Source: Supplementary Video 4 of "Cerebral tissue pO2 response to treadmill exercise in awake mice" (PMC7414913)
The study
The authors train head-fixed, awake young male C57BL/6 mice to run on a motorised treadmill and use two-photon microscopy and Doppler OCT to measure blood flow and tissue oxygen in the cortex, through a thinned-skull window over the left barrel cortex, at rest and at three speeds.

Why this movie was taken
It is one of four example recordings (Videos 3-6) of capillary line scans at 15 m/min, the fastest speed. Plasma is labelled with injected FITC-dextran and appears bright; red blood cells are unlabelled and appear as dark shadows. Each frame is a space-time image, not a picture of tissue: one axis is position along a scanned line (about 20 µm), the other is time. The methods give 800 lines per second and 250 ms (200 lines) per space-time image. Scans ran along or across a capillary; the caption does not say which this is, but the layout suggests across, with time vertical. No clock or scale bar is printed.

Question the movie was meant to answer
How do the capillary's position and the line-scan signal behave over time while the mouse runs?

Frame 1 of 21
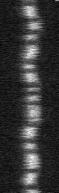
A single capillary in the barrel cortex, the whisker area of somatosensory cortex, is carrying red blood cells in near single file past the laser line while the mouse runs. FITC-dextran fills the plasma, and each unlabelled red cell, squeezed into a lumen narrower than its resting diameter, displaces that plasma and blocks the signal as it crosses. With time running down the frame, bright plasma segments alternate with dark cell shadows. I count roughly 13 shadows in the 250 ms, about 50 cells per second, so this vessel is well perfused; in other work, barrel-cortex capillaries of awake resting mice averaged about 42 per second with a wide spread [PMC6636997]. The plasma segments differ in length, so the cells arrive irregularly, some close together and others after a longer plasma gap, as is usual in capillaries. The lumen is about 4 µm wide at half its peak brightness if the line is 20 µm long, a capillary calibre.

In other work, active neurons raise local flow by relaxing arterioles and probably pericytes; the study asks whether running does this and improves oxygen supply. This one frame has no resting comparison, so it cannot show a rise. The plasma column also shifts sideways by about 1–2 µm within the frame, probably because running moves the brain under the skull, though cells passing off-centre could contribute. The capillary nevertheless stays within the scanned line.

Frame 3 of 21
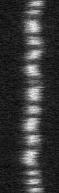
The capillary keeps delivering red cells at a nearly constant rate. I count about 14 cell shadows in this 250 ms sweep, roughly 55 per second, which matches the first sweep within counting error. Supply is steady on average but uneven from cell to cell. The last few cells pass only about 10–12 ms apart, against nearer 20 ms earlier, and one plasma gap is so thin that it barely shines between its neighbouring cells. Such clustering probably arises where cells divide unequally at upstream branches.

The plasma column keeps a similar width, so no dilation is resolved. The column sits under 1 µm from its earlier average position, and late in the sweep it swings about 1.5 µm to one side and returns within tens of milliseconds. Both edges move together, which favours movement of the whole vessel over cells masking one side of the lumen. Brain movement during running is the likely cause, and the capillary remains on the scan line.

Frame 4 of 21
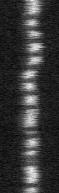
The capillary's red cell supply holds steady while running jolts the brain around it. I count 13 or 14 cell shadows, about 52–56 per second, so flux is unchanged within counting error. Spacing is more even at first, with cells about 15–17 ms apart through the first half. Then a plasma gap of about 20 ms opens, followed by a closely spaced group and one long, dim shadow that is probably two cells nearly touching.

The vessel drifts about 1 µm to one side over tens of milliseconds, then moves back nearly 2 µm within roughly 25 ms, and only partly recovers afterwards. Both edges move together and the lumen stays near 4 µm wide, so this is displacement rather than constriction. A plasma segment caught during the move is slanted, as expected if the vessel is still moving while it crosses the line. A footfall or postural jolt is a likely cause. A heartbeat is less likely, since a running mouse's heart would beat about three times in this sweep and only one such jump appears.

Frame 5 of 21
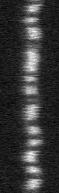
The capillary still supplies red cells at about its earlier rate, roughly 13–14 shadows or 52–56 cells per second, but the first half of the sweep shows how irregular that supply is. A plasma gap of about 30 ms passes with no clear cell, the longest so far. Two pairs of shadows, one before it and one after, are separated only by a dim sliver of plasma, probably cells nearly touching. Arrivals then even out to about 14–21 ms apart. Gaps and clusters offset each other, so this looks like uneven spacing rather than a change in flow.

One grey shadow just after the long gap is incomplete, perhaps a cell tilted or off-centre with plasma slipping past it.

Late in the sweep the vessel shifts to and fro by about 1–1.5 µm, each leg taking 20–25 ms, with lumen width unchanged. Same-side extremes are only about 50 ms apart, faster than a stride or an expected heartbeat, so part of this may be tissue recoiling after a push. Locomotor movement remains the likely source, though a rhythm tied to stepping cannot be established here.

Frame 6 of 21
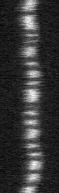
The capillary passes more red cells in this sweep than in earlier ones, and they travel in tighter groups. I count about 16 shadows, roughly 64 per second against 52–56 before, with plasma slivers between neighbours 8–11 ms apart. Only two intervals reach about 23 ms, and one of these ends in a broad shadow that may be two cells. The rise is only two or three cells, so a crowded stretch of the cell train from upstream branching explains it as well as faster flow. Shadow counts alone cannot separate hematocrit from speed.

The lumen stays near 4 µm, so no dilation is resolved. The vessel drifts about 1 µm and partly returns, drifts again, then swings back about 2 µm within roughly 40 ms, an excursion as large as the jolt two sweeps earlier. A fast late shift also appeared in the previous sweep. Mice walking a little faster than this, at 34 cm/s, take about five strides a second [PMC1201165], so stepping is a plausible cause, but without paw tracking this remains a guess.

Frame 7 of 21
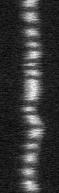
The capillary's red cell flux falls back to its earlier level, about 14 shadows or 56 per second. The higher count in the last sweep was therefore brief, which fits a crowded stretch of cells better than a sustained rise in flow. Spacing stays uneven: four cells pass in quick succession, the last three only 8–13 ms apart, then a clear plasma segment of about 27 ms follows. Afterwards cells arrive fairly evenly, mostly 13–19 ms apart.

Those later cells keep coming while the vessel makes an abrupt movement, so the jolt does not visibly interrupt perfusion. The vessel drifts about 1 µm, eases back, swings about 2 µm in roughly 25 ms, then returns by a little more than 2 µm over about 55 ms. A slanted plasma segment follows the swing, and the lumen stays near 4 µm wide, again indicating displacement rather than constriction. The rapid reversal suggests tissue pushed and recoiling, probably with a step. This jolt comes after mid-sweep, not at the end as in the previous one.

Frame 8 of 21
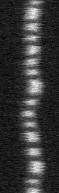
The capillary carries about 15 red cells past the line in this sweep, roughly 60 per second. That lies between the recent counts, so supply is fluctuating around a stable level. The train is more regular than before: most cells arrive 13–21 ms apart, and only two intervals reach about 25 ms.

The vessel's movement is now more wave-like. After a fairly quiet start it shifts about 1 µm one way and swings back about 2 µm within some 35 ms. It then drifts about 2.5 µm in the first direction over about 70 ms and rebounds part of the way in about 20 ms. Lumen width holds near 4 µm and plasma stays bright at both extremes, so the capillary has not left the focal plane.

The two extremes on the same side are about 100 ms apart. Alternating footfalls could produce that interval, but so could fast breathing or a heartbeat, and one cycle cannot separate them; heartbeat is harder to dismiss here than for the earlier isolated jolts.

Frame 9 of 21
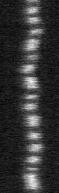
The capillary holds its red cell supply while the brain keeps shifting around it. I count 15 or 16 shadows, about 60–64 per second, within the range already seen. Most cells arrive 12–22 ms apart. Near the end two pass within about 8 ms, separated by a thin plasma sliver, and a plasma gap of about 22 ms follows. One dim plasma segment earlier lies between bright ones, so it is more likely cells nearly touching, or one partly filling the lumen, than loss of focus.

The vessel drifts about 1 µm one way, then swings back nearly 2.5 µm over some 50 ms, with a slanted plasma segment at the turn. It recovers about 1 µm quickly, pauses, and drifts slowly onward before easing back. Lumen width stays near 4 µm.

Extremes on the same side are now about 150 ms apart, against 100 ms before. This varying interval and uneven waveform make a heartbeat alone less likely and fit irregular stepping or postural adjustment better, though breathing remains possible.

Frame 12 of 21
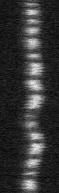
The capillary keeps its red cell supply at the established level: about 14–16 cells pass per 250 ms over this interval (56–64 per second), with 15 or 16 in the latest sweep. Their spacing still ranges from about 9 to 27 ms, so delivery is steady overall but irregular from cell to cell.

The vessel begins the middle sweep of this interval about 2 µm from where it later settles, then recovers, so its excursions remain large. In the latest sweep it drifts more than 1 µm one way over the first half, swings back about 1.7 µm within some 30 ms, reverses just as fast, then travels roughly 2 µm back over about 45 ms. At the first return, two plasma segments are dim, one of them about 10 ms long. Plasma is bright again at a similar sideways position later, so sideways displacement alone cannot explain this. A red cell partly filling the lumen, or brief movement in depth, is plausible. An off-centre cell could also exaggerate the apparent swing.

Same-side extremes are now about 65–80 ms apart, near a running mouse's expected heartbeat period, so cardiac pulsation may add to locomotor movement. The varying intervals still argue against heartbeat alone.

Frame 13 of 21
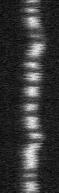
The capillary carries slightly fewer red cells in this sweep, about 13 shadows or 52 per second, the low end of its range. Much of the shortfall comes from one plasma segment of roughly 33 ms with no clear cell, at least as long as any so far, while cells elsewhere mostly arrive 10–23 ms apart. This looks like a sparse stretch of the cell train, not a sustained fall in supply. An earlier dim segment probably lies between two nearly touching cells.

The vessel shifts nearly 2 µm to one side and recoils within about 25 ms, drifts back less than 1 µm over the next 60–80 ms, then repeats the excursion. The second recoil runs through the long cell-free plasma, where both edges slant together and then straighten; off-centre cells cannot explain that, so the vessel itself moves. Lumen width stays near 4 µm. The excursions are about 120 ms apart, a plausible interval for alternating footfalls and longer than a running mouse's expected heartbeat, though breathing remains possible.

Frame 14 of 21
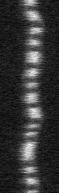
The capillary passes about 14 red cells in this sweep, roughly 56 per second, so the low count before it was brief, as expected from a sparse stretch of the cell train. Most cells arrive 14–22 ms apart. Late in the sweep three pass only about 12 ms apart, followed by a plasma segment of about 25 ms with no clear cell: a cluster and a gap that offset each other.

The vessel shifts about 2 µm one way within some 30 ms, eases back over about 60 ms, pauses, then repeats a smaller excursion. This time it overshoots, swinging about 2.5 µm the other way before recovering. The long plasma segment slants along both edges during that swing, so the vessel itself moves; the lumen shows no clear change in calibre.

These excursions are again about 120 ms apart. The repeat strengthens the case for a rhythmic driver, plausibly alternating footfalls, but breathing or a slower-than-expected heartbeat cannot be excluded. Their different shapes suggest more than one source.

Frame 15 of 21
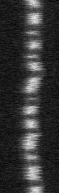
The capillary passes about 13 red cells in this sweep, roughly 52 per second, the low end of its range. Three stretches of plasma, one just before mid-sweep and two in the second half, separate successive cells by about 26–28 ms, while most others pass 9–19 ms apart. Thin or dim plasma slivers mark closely following cells. This again looks like loose and crowded stretches of the cell train; one low count does not show that flow has fallen.

The vessel stays nearly still for about 90 ms, shifts about 1.5 µm within some 30 ms, holds there for about 70 ms, then drifts back by a similar amount. The long plasma segment slants on both edges during the shift, so the vessel moves without a clear change in calibre. The fine jaggedness of later segments, alternating nearly line by line, is too fast for pulse or stride and is probably instrumental.

Only one large swing appears, so the 120 ms interval is not repeated. That does not rule out a regular driver: the swing comes roughly 190 ms after the last one of the previous sweep, and mice walking at 34 cm/s take about 200 ms per stride [PMC1201165]. One strong push per stride would fit, as would variable posture.

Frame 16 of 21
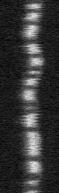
The capillary still passes about 13 or 14 red cells in this sweep, 52–56 per second, but late on it carries another long cell-poor stretch, as long as any so far: about 33 ms of bright plasma with no clear cell, or nearly 40 ms between neighbouring shadows. Other cells arrive mostly 9–25 ms apart and resume normal spacing afterwards, so this is probably an uneven split upstream, not slowing. In other work, capillary oxygen peaks as each red cell passes and falls to the level of the nearby tissue between cells [PMC4775210], so this gap probably means a brief local dip; oxygen is not measured here.

The vessel swings about 1.6 µm one way in 35 ms and about 2.3 µm back in some 40 ms, then returns slowly over about 100 ms before reversing again. Lumen width stays near 4 µm. Same-side extremes are about 140 ms apart, near the earlier 120 ms, and the largest swing comes some 240 ms after that of the last sweep, so the motion is recurring. Stepping remains plausible, with breathing not excluded.

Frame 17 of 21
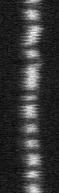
The capillary carries its fewest red cells so far, about 11 shadows or 44 per second. Two cell-poor plasma segments account for much of this: neighbouring shadows are about 31 ms and then 40 ms apart, the latter matching or slightly exceeding the previous sweep's longest gap. Later cells arrive 13–25 ms apart, without the tight clusters that offset earlier gaps. With recent sweeps already at 13–14 cells, a modest decline in flux is now possible. The shadows are also slightly longer, about 6.5 ms against nearer 5 ms in the early sweeps, which could mean slower cells, although near-touching pairs would look similar. An uneven upstream split remains enough to explain one low count.

The vessel recoils a little over 1 µm within about 20 ms during the first long segment, with both edges slanting together, so tissue moves without clear calibre change. Plasma then reappears obliquely behind a cell, from either another brief shift or a tilted cell edge. A slow drift and return of about 1.5 µm follow, so no regular rhythm is evident in this sweep.

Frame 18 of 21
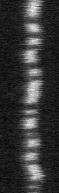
The capillary's red cell supply partly recovers from the last sweep's low: I count about 12 or 13 shadows, roughly 48–52 per second. The uncertainty is a very dim plasma sliver after mid-sweep, which lies either between two nearly touching cells or beside one that partly fills the lumen. A cell-poor stretch persists, with about 30 ms of plasma and neighbouring shadows some 36 ms apart, but closely spaced cells, 9–12 ms apart, have returned. This weakens the case for a steadily continuing decline, although flux remains at the low end of its range and the shadows are still slightly longer than in early sweeps, so somewhat slower cells remain possible.

The vessel drifts about 1.5 µm over some 55 ms, beginning in the long plasma segment, then later moves about 1.7 µm the other way within 25 ms. Both edges slant together each time, so the tissue moves without clear calibre change. Some same-side extremes are only about 45 ms apart, faster than an expected heartbeat or stride. Tissue recoil, or off-centre cells mimicking small shifts, probably overlies any stepping motion.

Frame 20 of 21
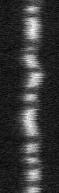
The capillary's red cell flux rebounded to about 13–14 cells (52–56 per second) in the intervening sweep, then fell again to 11–12, or 44–48 per second. That rebound argues against a steady decline. Still, recent sweeps average nearer 50 per second than the earlier 58 or so. Single-cell shadows over these last four sweeps also average about a millisecond longer than in the first twelve, while the share of time spent in shadow is unchanged at about 31%. That combination fits modestly slower cells better than a more dilute train, though merged shadows could mimic it.

The latest low count comes with a loose cell train. One plasma segment lasts about 29 ms and another about 35 ms, with neighbouring shadows some 45 ms apart, the longest yet. The shadow after the first long segment is broad with a faint sliver inside, probably two cells nearly touching, so clustering and emptiness still go together.

The vessel swings nearly 2 µm one way in some 25 ms and recoils similarly fast. Consecutive plasma segments slant in opposite directions, and lumen width shows no clear change. A slower drift of about 1 µm follows. The main swings of the last two sweeps are about 240 ms apart, close to the expected stride period at this speed, which strengthens the case for a push with each stride.

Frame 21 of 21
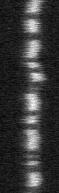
The capillary ends the movie with red cells still passing near the low end of their range, about 11 or 12 in this sweep, or 44–48 per second. Uncertainty comes from two very dim plasma slivers, each either between nearly touching cells or beside one partly filling the lumen. Neighbouring shadows range from about 10 to 35 ms apart, with several loose stretches rather than one dominant gap. Two low sweeps in a row make a modest fall in flux more likely. Shadows remain slightly long, which points toward slower cells, but a scan across the vessel cannot measure their speed directly.

The vessel swings about 1.6 µm within some 25 ms and recoils about as fast, then stays nearly still for almost 100 ms. Both edges shift together without clear calibre change. This swing comes about 250 ms after the previous sweep's, as that one followed its predecessor, again fitting a brief push with each stride. Across the sweeps, running moves this capillary by up to nearly 3 µm within a sweep without carrying it off the line, so its red cells remain countable throughout.

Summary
A barrel-cortex capillary about 4 µm wide (at half peak brightness, if the line is 20 µm) carries red cells in near single file while the mouse runs. Each cell displaces FITC-dextran-labelled plasma and casts a shadow, so shadow counts give red cell flux. Times assume consecutive 250 ms sweeps, about 5.25 s in all; the vessel's position jumps by about 2 µm between frames 2 and 3, so some lines may be missing between sweeps.

Flux was about 50–56 cells per second over the first 1.25 s (frames 1–5), reached about 64 in frame 6 (1.25–1.5 s), and stayed near 56–64 through frame 12 (to 3 s). It then eased to 52–56 (frames 13–16), dipped to about 44 in frame 17 (4–4.25 s), partly recovered, and ended at 44–48. Crowded groups alternated with cell-poor plasma, with shadows up to about 45 ms apart (frame 20), probably reflecting uneven division at upstream branches.

The vessel repeatedly shifted 1–2.5 µm within tens of milliseconds and recoiled, while its width stayed constant to within about 0.2 µm. Running probably moves the brain under the skull.

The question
The movie answers this partly. It clearly shows that the capillary moves sideways by up to nearly 3 µm within a sweep yet stays on the scan line, with plasma and cell shadows countable throughout. Frames 7–9, 11 and 14 show the largest swings; frames 12, 16 and 20 show other clear swings and recoils. Both plasma edges shift together in every sweep, which supports whole-vessel movement. The signal keeps alternating between plasma and cells, with variable spacing and a modest late fall in flux. A companion scan across a capillary (Video 6) shows similar, slightly smaller movement.

Without a resting sweep, the movie cannot show what running changes. It also cannot prove the source of movement, measure cell speed or oxygen directly, or exclude small movements in depth.

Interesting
First, counts fell by about a fifth in frames 17–21, and long cell-poor stretches became more common. Single-cell shadows lengthened by about 1 ms (from about 5 to 6 ms) while the share of time in shadow stayed near 31%, which fits somewhat slower cells better than a more dilute train. I have moderate confidence in the lower flux over this last second and low confidence in slowing: nearly touching cells can lengthen shadows, and shadows also lengthened slightly in Video 6 without a fall in counts. Longer recordings through rest and running, with scans along the vessel and its upstream branch, would separate speed from hematocrit.

Second, the cell train is strongly irregular, clearly visible in frames 6, 16 and 20. Nearby tissue may therefore receive oxygen in brief pulses. I am confident of the irregularity but not its oxygen effect, which a phosphorescent oxygen probe read alongside cell passage could test.

Third, single intervals between swings varied from about 45 to 190 ms, yet over the whole movie the motion tends to repeat every 210–250 ms (about 4–5 per second), most clearly in the second half. In other work mice take about five strides a second at 34 cm/s [PMC1201165], so at 25 cm/s this rhythm is close to the expected stride rate and much slower than the heart. Stepping is therefore the best candidate, with tissue recoil, and possibly breathing or heartbeat, adding the faster swings. The rhythm is modest, and gaps between sweeps would alter its period; synchronised paw tracking, ECG and respiration, with fast volume imaging, could confirm the source.

